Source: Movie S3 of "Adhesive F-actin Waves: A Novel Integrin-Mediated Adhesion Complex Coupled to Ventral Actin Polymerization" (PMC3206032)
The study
The authors use live fluorescence imaging of cultured mammalian cells, mainly the human osteosarcoma line U2OS, to ask whether Arp2/3-mediated actin polymerization at the ventral (substrate-facing) membrane is related to integrin-based adhesion to the extracellular matrix.

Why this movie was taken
It is part of the comparison with known integrin-containing structures, including invadopodia (described in the paper as small, about 0.5 µm, central puncta that last over 30 min and contain Arp2/3 and integrins). U2OS cells co-express Arp3-GFP (a subunit of the Arp2/3 complex) and αV integrin-tagRFP (part of a fibronectin receptor). The standard substrate was fibronectin-coated glass; no drug treatment is stated. Imaging is TIRF, which shows only about the lowest 150 nm of the cell. Three panels show the same field: Arp3 (left, greyscale), integrin (middle, greyscale) and merge (right, Arp3 green, integrin red). Frames are 5 s apart for 10 min; the clock is min:sec. Scale bar 10 µm.

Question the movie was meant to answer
Where do Arp3 and αV integrin appear at the ventral surface, how long do their structures last, do they move, and do the two signals overlap in space and time?

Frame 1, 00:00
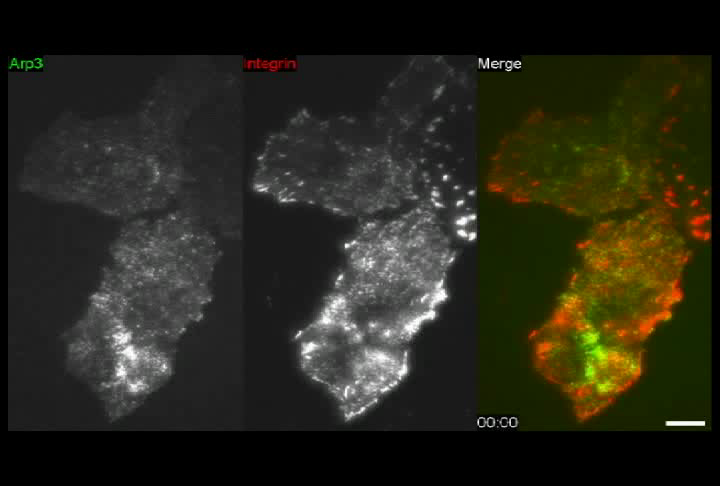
These U2OS cells hold on to fibronectin through αV integrins, which span the ventral membrane and couple, through adaptor proteins, to actin inside. In other work, traction on that link matures small contacts into elongated focal adhesions. The Arp2/3 complex, reported here by Arp3, nucleates branched actin that can push on membrane, classically at lamellipodia but also at invadopodia, endocytic sites and other ventral structures. The movie asks whether ventral Arp2/3 assemblies share sites and timing with integrin, and whether they stay put or travel.

At the start, the two proteins are largely segregated. Integrin is concentrated in plaques along the cell margins, probably focal adhesions; the neighbour beside the upper cell has large, discrete ones but little detectable Arp3, perhaps because it expresses little of the tagged protein. Integrin also speckles the ventral membrane between plaques. Arp3 forms faint puncta across the ventral surface and a short arc in the upper cell, but its strongest accumulation is a dense, irregular cluster in the narrow end of the lower cell mass, away from the margin. There Arp3 outweighs integrin, although integrin is enriched close by. The cluster could be invadopodial puncta or a broader actin assembly; one frame cannot reveal its lifetime or motion.

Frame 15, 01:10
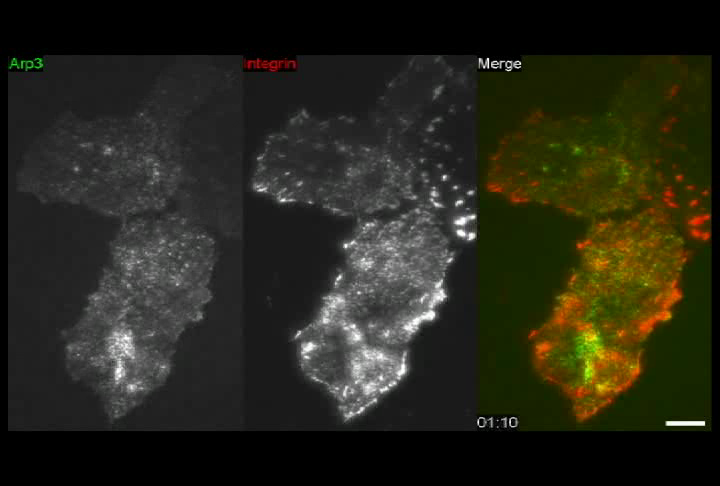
The cell is rebuilding its ventral Arp2/3 assembly within about a minute. In the narrow end of the lower mass, Arp3 is lost from the patch by the margin and dims markedly in the lobes toward the opposite side and the tip. The central part persists and fills out into a compact patch with a short tail. The losses are gradual, so this looks like local disassembly outpacing new branching at the flanks while nucleation continues in the centre. Net travel of the whole structure is not yet clear.

Ventral αV integrin is changing too. It falls by about a quarter in the broad patches beside the near margin and on the opposite flank, and starts to rise under the persisting central Arp3, while the marginal plaques keep their positions. Such remodelling argues against the entire cluster being long-lived invadopodial puncta; a spreading actin assembly is more likely.

In the upper cell, a few discrete Arp3 puncta brighten and peak between about 00:50 and 01:20. Integrin at the same spots is weaker but begins to gain, most clearly at the brightest one. They could be small versions of the larger assembly, or endocytic sites that carry integrin.

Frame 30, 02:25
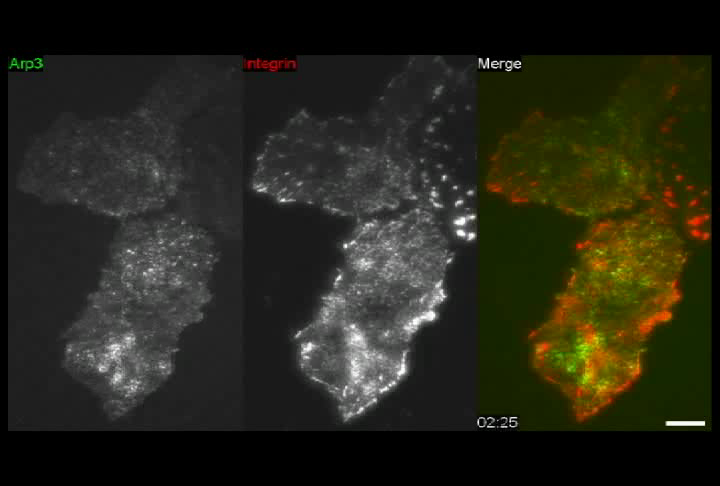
The ventral Arp2/3 assembly is moving as a front rather than staying anchored. In the narrow end of the lower mass, the compact patch loses Arp3 on its inner side and its tail fragments, while Arp3 puncta build up toward the nearby margin, mostly in membrane that held little before. This advance is probably new branching ahead of disassembly behind, as in actin waves, rather than a rigid structure sliding. It makes a stable invadopodial core unlikely.

The αV integrin gain is now obvious: a band strengthens through the area the Arp3 patch occupied, lying mostly beside or behind the strongest remaining Arp3. Meanwhile integrin keeps fading by the near margin and on the opposite flank, where Arp3 was lost earlier. Integrin may be gathering in new contacts after Arp2/3 arrives and leaving them after it goes, although membrane settling closer to the glass could also raise its TIRF signal. The marginal plaques stay put.

In the upper cell, the bright Arp3 puncta fade between about 01:20 and 02:25, showing that they are transient. Integrin at the same spots brightens as Arp3 falls, peaking 45 to 60 s after Arp3 at two of them and still climbing at the third, so the order seen in the large assembly repeats at single puncta.

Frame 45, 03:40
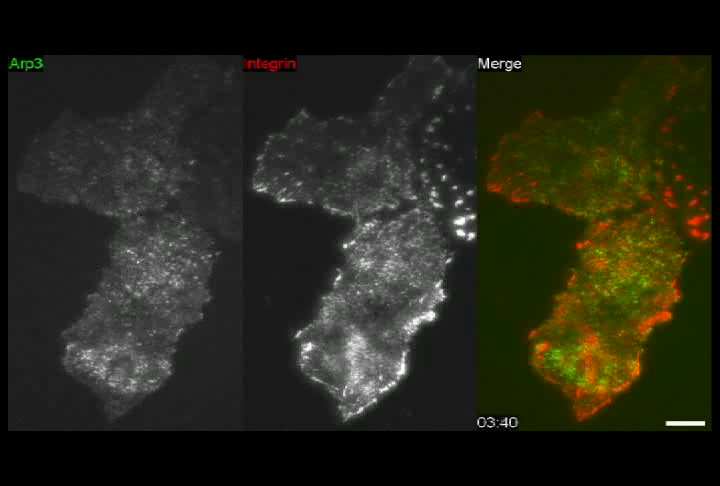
The Arp2/3 assembly is opening outward: branched actin is probably being dismantled in its middle while nucleation continues around the edges. Over roughly the first 35 s the bright patch breaks up and dims. Arp3 then forms a broken ring of smaller puncta around a depleted centre, strongest toward the nearby margin, where the front advances at about 2 to 3 µm/min, and weaker toward the tip and opposite side. So this is not simply one front heading for the margin. Photobleaching is an unlikely cause, because the Arp3 puncta in the wider part of the same mass persist.

The αV integrin band does not disperse with the patch. It is brightest near 02:50 and remains in and beside the area Arp3 has left, so this ventral integrin outlasts the local Arp2/3 by at least a minute, and fainter integrin now rises behind the advancing front. Integrin staying high as Arp3 falls also argues against membrane height alone driving both signals. Retained adhesive contacts are plausible, but whether Arp2/3 recruited them is unproven. The marginal plaques keep their positions, though those on the far flank of the wider part are losing integrin.

At about 02:45 to 03:10 the upper cell builds a bright Arp3 cluster in its margin facing the lower mass, and the dark gap between them starts to narrow. This is probably the start of a local protrusion.

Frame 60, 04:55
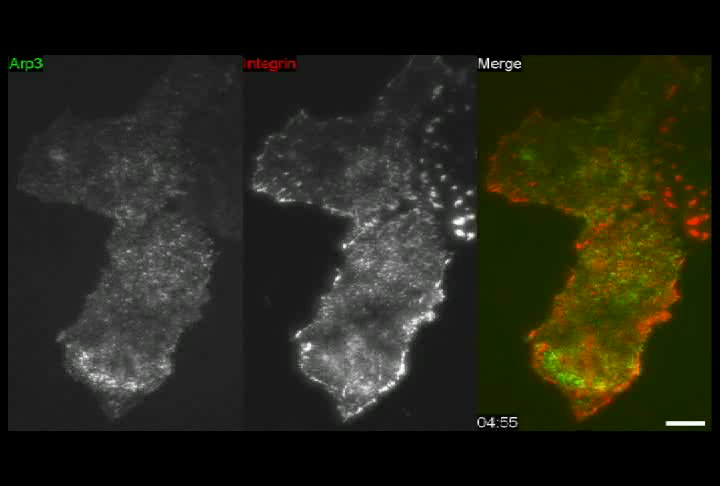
The Arp2/3 assembly in the narrow end has travelled outward and is now gathering into a crescent just inside the margin. Arp3 thins on the inner side of the broken ring, then brightens along the outer arc by 04:55. That fits an actin wave, with branching renewed at its outer edge and lost behind, and not a fixed invadopodium.

The αV integrin band left behind loses about a third of its intensity and breaks into diffuse speckle, while integrin climbs in a new zone nearer the margin that Arp3 reached earlier. This ventral integrin therefore trails Arp3 in both gain and loss, probably in short-lived contacts that disassemble once the branched actin has moved on. Bleaching alone is too small: the neighbour's plaques have lost only about a tenth.

In the upper cell, a new Arp3 patch emerges near the outer margin from about 04:10 and strengthens; integrin there is only beginning to rise, so it offers an independent test of the order. At the junction, Arp3 spreads from the upper cell's margin into the gap, and a thin sheet with some integrin now bridges to the lower mass. Branched actin is probably pushing this sheet outward.

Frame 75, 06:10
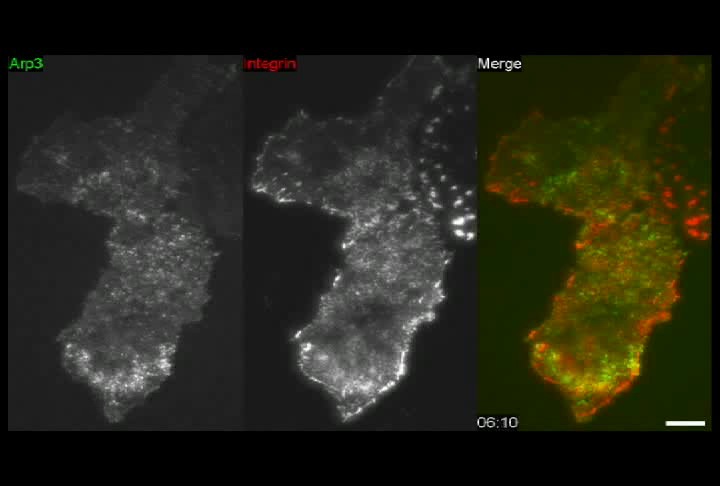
The Arp2/3 wave is now spreading along the margin of the narrow end rather than only outward. The crescent fills in around the base of the tip and strengthens on the opposite side, making a U of Arp3 puncta around a depleted interior. Branching is probably recruiting the neighbouring cortex while its inner edge disassembles. The outline of this end barely moves, so this ventral actin is not driving obvious protrusion there.

αV integrin again rises behind and partly within the new Arp3 zone, especially near the base of the tip, giving more overlap in the merge, while the area farther inside loses integrin. Those opposite changes fit short-lived contacts that form and dissolve in the wave's wake, and bleaching cannot explain the gain.

In the upper cell, the patch first seen near 04:10 fades while integrin at its site climbs to a maximum, supporting the same Arp3-then-integrin order. Arp3 puncta appear farther inward from about 05:30, suggesting a second travelling wave.

At the junction the cells do protrude: a sheet rimmed with Arp3 has filled most of the gap and pushed the concave corner outward by about 2 µm since 03:40, past plaques of the lower mass that stay in place. Integrin is building up behind the Arp3 rim, so new contacts are probably forming under the sheet.

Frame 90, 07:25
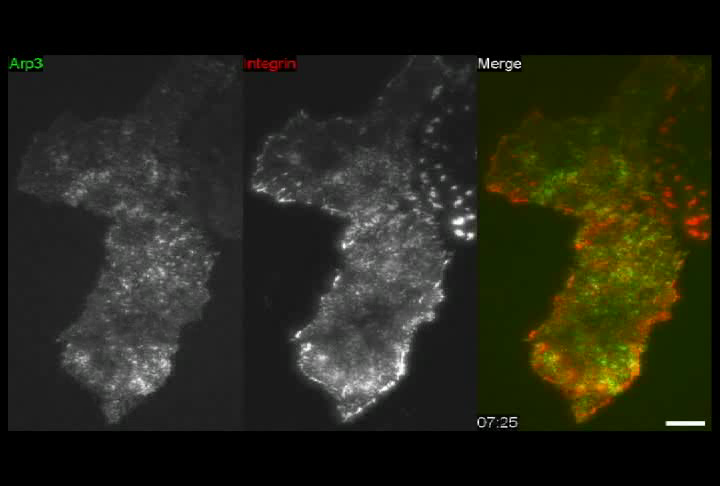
The Arp2/3 wave is breaking up its U shape and turning back into membrane it had already cleared. In the narrow end, Arp3 thins along the arm nearer the upper cell's free margin and on that side of the tip's base. On the opposite side it gathers from about 06:50 and spreads inward into the depleted interior. Travel is therefore not always outward. Nucleation can restart in previously cleared territory, as expected of an excitable actin system recovering from a refractory period, though that mechanism is a guess; in Dictyostelium, ventral actin waves can also change direction [PMC2851664].

αV integrin stays enriched around the tip's base, including where Arp3 has thinned, again consistent with contacts outlasting branched actin. Under the returning Arp3 on the opposite flank it is already rising modestly, by roughly a tenth.

In the upper cell, Arp3 strengthens into a band reaching the concave margin by 07:25, supporting a travelling assembly. Integrin begins to rise at the band's inner end from about 06:15 and forms a distinct spot there, the part Arp3 reached first. At the junction, integrin thickens along the new rim of the sheet and the corner of the lower mass, so adhesion is being added there even though most marginal plaques keep their positions. In the wider part of the lower mass, Arp3 puncta regroup toward the middle, perhaps a weaker wave.

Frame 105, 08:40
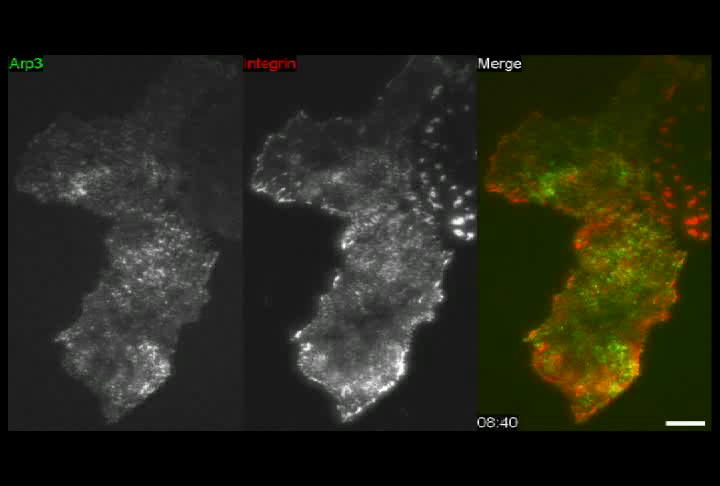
The Arp2/3 assembly in the narrow end is shifting to one side while still pushing inward there. Arp3 fades from the arm nearer the upper cell's free margin and thins around the middle of the tip's base, while a compact patch of dense puncta persists on the opposite flank and brightens at its inner edge, continuing into membrane it had cleared. Branching is probably sustained there while disassembly wins elsewhere, though a competing demand for Arp2/3 or its activators is possible.

αV integrin keeps rising beside and within that patch, and on the side Arp3 has left it remains but starts to decline, again outlasting the branched actin.

In the upper cell, Arp3 condenses into a bright patch just inside the concave margin from about 08:00. Integrin at the inner end of the band is now bright, and a second, diffuse integrin patch grows toward the margin, partly where the Arp3 band lay at 07:25. That is better support for Arp3 preceding integrin in a second place. Arp3 also brightens at two corners of the lower mass, perhaps in small marginal ruffles, and integrin gains at the corner near the neighbour. Beside the junction, integrin at the corner of the lower mass reaches its brightest after Arp3 has thinned there. Most other marginal plaques keep their positions.

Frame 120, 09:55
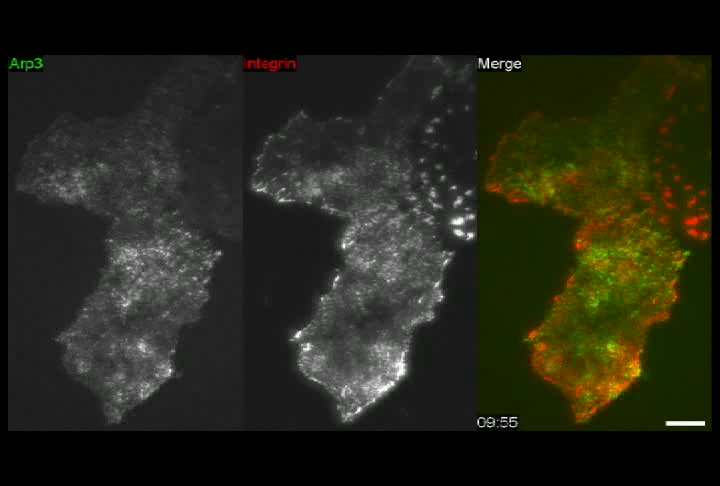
The Arp2/3 patch in the narrow end is splitting into diverging parts. Arp3 empties from its middle by about 09:20, leaving one cluster on the inner side and two smaller ones along the margin. This repeats the centre-first loss seen at 03:40 and fits disassembly behind separating edges; the inner cluster has crept about 2 µm farther into the interior since 08:40. αV integrin stays high across the flank between the clusters and rises strongly toward the inner one, so it is following this inward phase as it followed the outward one.

In the upper cell, Arp3 at the concave margin dims after about 09:05 and new Arp3 appears farther toward the cell's outer corner, so the assembly is moving on rather than only dispersing. The integrin it leaves behind keeps brightening where Arp3 is falling. That strengthens the second example of integrin trailing and outlasting Arp3.

In the wider part of the lower mass, scattered Arp3 puncta condense into denser patches, one near the free margin and one reaching inward, probably another assembly forming, with only a slight integrin gain so far. Its local rise argues against bleaching as the general cause of loss. The marginal plaques keep their positions, so the ventral integrin that trails Arp3 behaves differently from these more stable adhesions.

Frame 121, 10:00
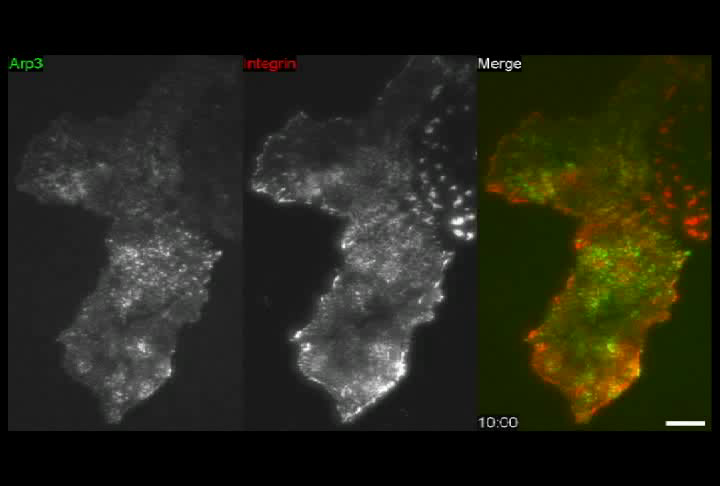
The ventral system does not visibly change over these last 5 s, which fits Arp2/3 assemblies that are rebuilt over tens of seconds to minutes. In the narrow end, the inner and marginal Arp3 clusters remain separate, with αV integrin still high on the flank between them. In the upper cell, the integrin patch still lies on the inner side of the Arp3 that is moving toward the outer corner.

Over the whole movie, the large Arp3 assemblies travel, split and re-form within minutes, unlike fixed invadopodial puncta lasting over 30 min. Ventral αV integrin rises where Arp3 has arrived or just passed, typically following it by about 75 to 95 s, and outlasts it, so the two share territory but only partly overlap in time. Marginal plaques mostly hold their positions, but not all hold their integrin: those on the far flank of the wider part lose about half, while the corner beside the junction gains. Branched actin may bring membrane or integrin into new contact with fibronectin, but this sequence alone cannot show causation. The late assembly in the wider part of the lower mass has only a slight integrin gain, so whether integrin follows there is left open.

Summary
These U2OS cells keep two αV integrin populations on fibronectin: marginal plaques that largely hold position, though those on the wider part's far flank lose about half their integrin, and a changeable ventral population linked to travelling Arp2/3 assemblies. Arp2/3 probably nucleates branched actin at an assembly's edges while disassembly clears its middle or rear. In the narrow end of the lower mass, Arp3 began as a dense cluster (00:00), advanced toward one margin (02:25) at about 2 to 3 µm/min, opened into a broken ring (03:40), gathered into a marginal crescent (04:55) and spread into a U (06:10). It turned partly inward (07:25), shifted to one flank (08:40) and split, its inner part still moving inward (09:55). Integrin rose where Arp3 had been or was passing, outlasted it, then dispersed in the first sites. In the upper cell, small Arp3 puncta (about 01:00), a patch (from about 04:10) and a band that condensed near the concave margin (08:40) and then moved toward the outer corner were each followed by integrin. From about 02:45 an Arp3-rimmed sheet, probably from the upper cell, closed most of the gap to the lower mass, with integrin added behind it. By 10:00 Arp3 had condensed in the wider part with only a slight integrin gain.

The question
The movie answers this largely. Location and motion are clear: Arp3 forms ventral puncta, patches, rings and crescents that travel and re-form, while integrin occupies fixed marginal plaques and changing ventral zones (00:00, 02:25, 06:10, 10:00). Arp3 assemblies keep one shape for only about one to two minutes, although Arp3 activity in the narrow end lasts all ten; the first integrin band stayed above half its peak for about four minutes. This is unlike fixed, 30-minute invadopodia. Overlap is partial in space and offset in time: across the cells integrin follows Arp3 by typically 75 to 95 s, and by 45 to 85 s at three single puncta. Causation remains unresolved, and TIRF intensity also depends on membrane height.

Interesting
First, Arp3 returned to cleared membrane around 07:25 and kept advancing to the end. This could reflect an excitable actin network recovering from a refractory period. I am fairly sure of the return, but not of the mechanism. Kymographs of return intervals, with acute Arp2/3 inhibition by CK-666, would test it.

Second, the dark gap between the upper cell and the lower mass, clear at 00:00, has largely closed by 06:10. Arp3 first gathers in the upper cell's facing margin (about 02:45), then rims the sheet that fills the gap, and integrin follows. Branched actin may help the cells' edges meet or overlap. Closure and this order are fairly certain; Arp2/3's role is a guess. Cadherin labelling and membrane markers of different colours would separate junction formation from overlap, and CK-666 would test the role.

Third, ventral integrin came and went while neighbouring plaques kept their places. The ventral contacts may be low-tension adhesions that never mature. I am fairly sure of the difference in behaviour, less of its cause. Paxillin and active-integrin labelling, traction imaging, and a membrane-only TIRF control would test it.

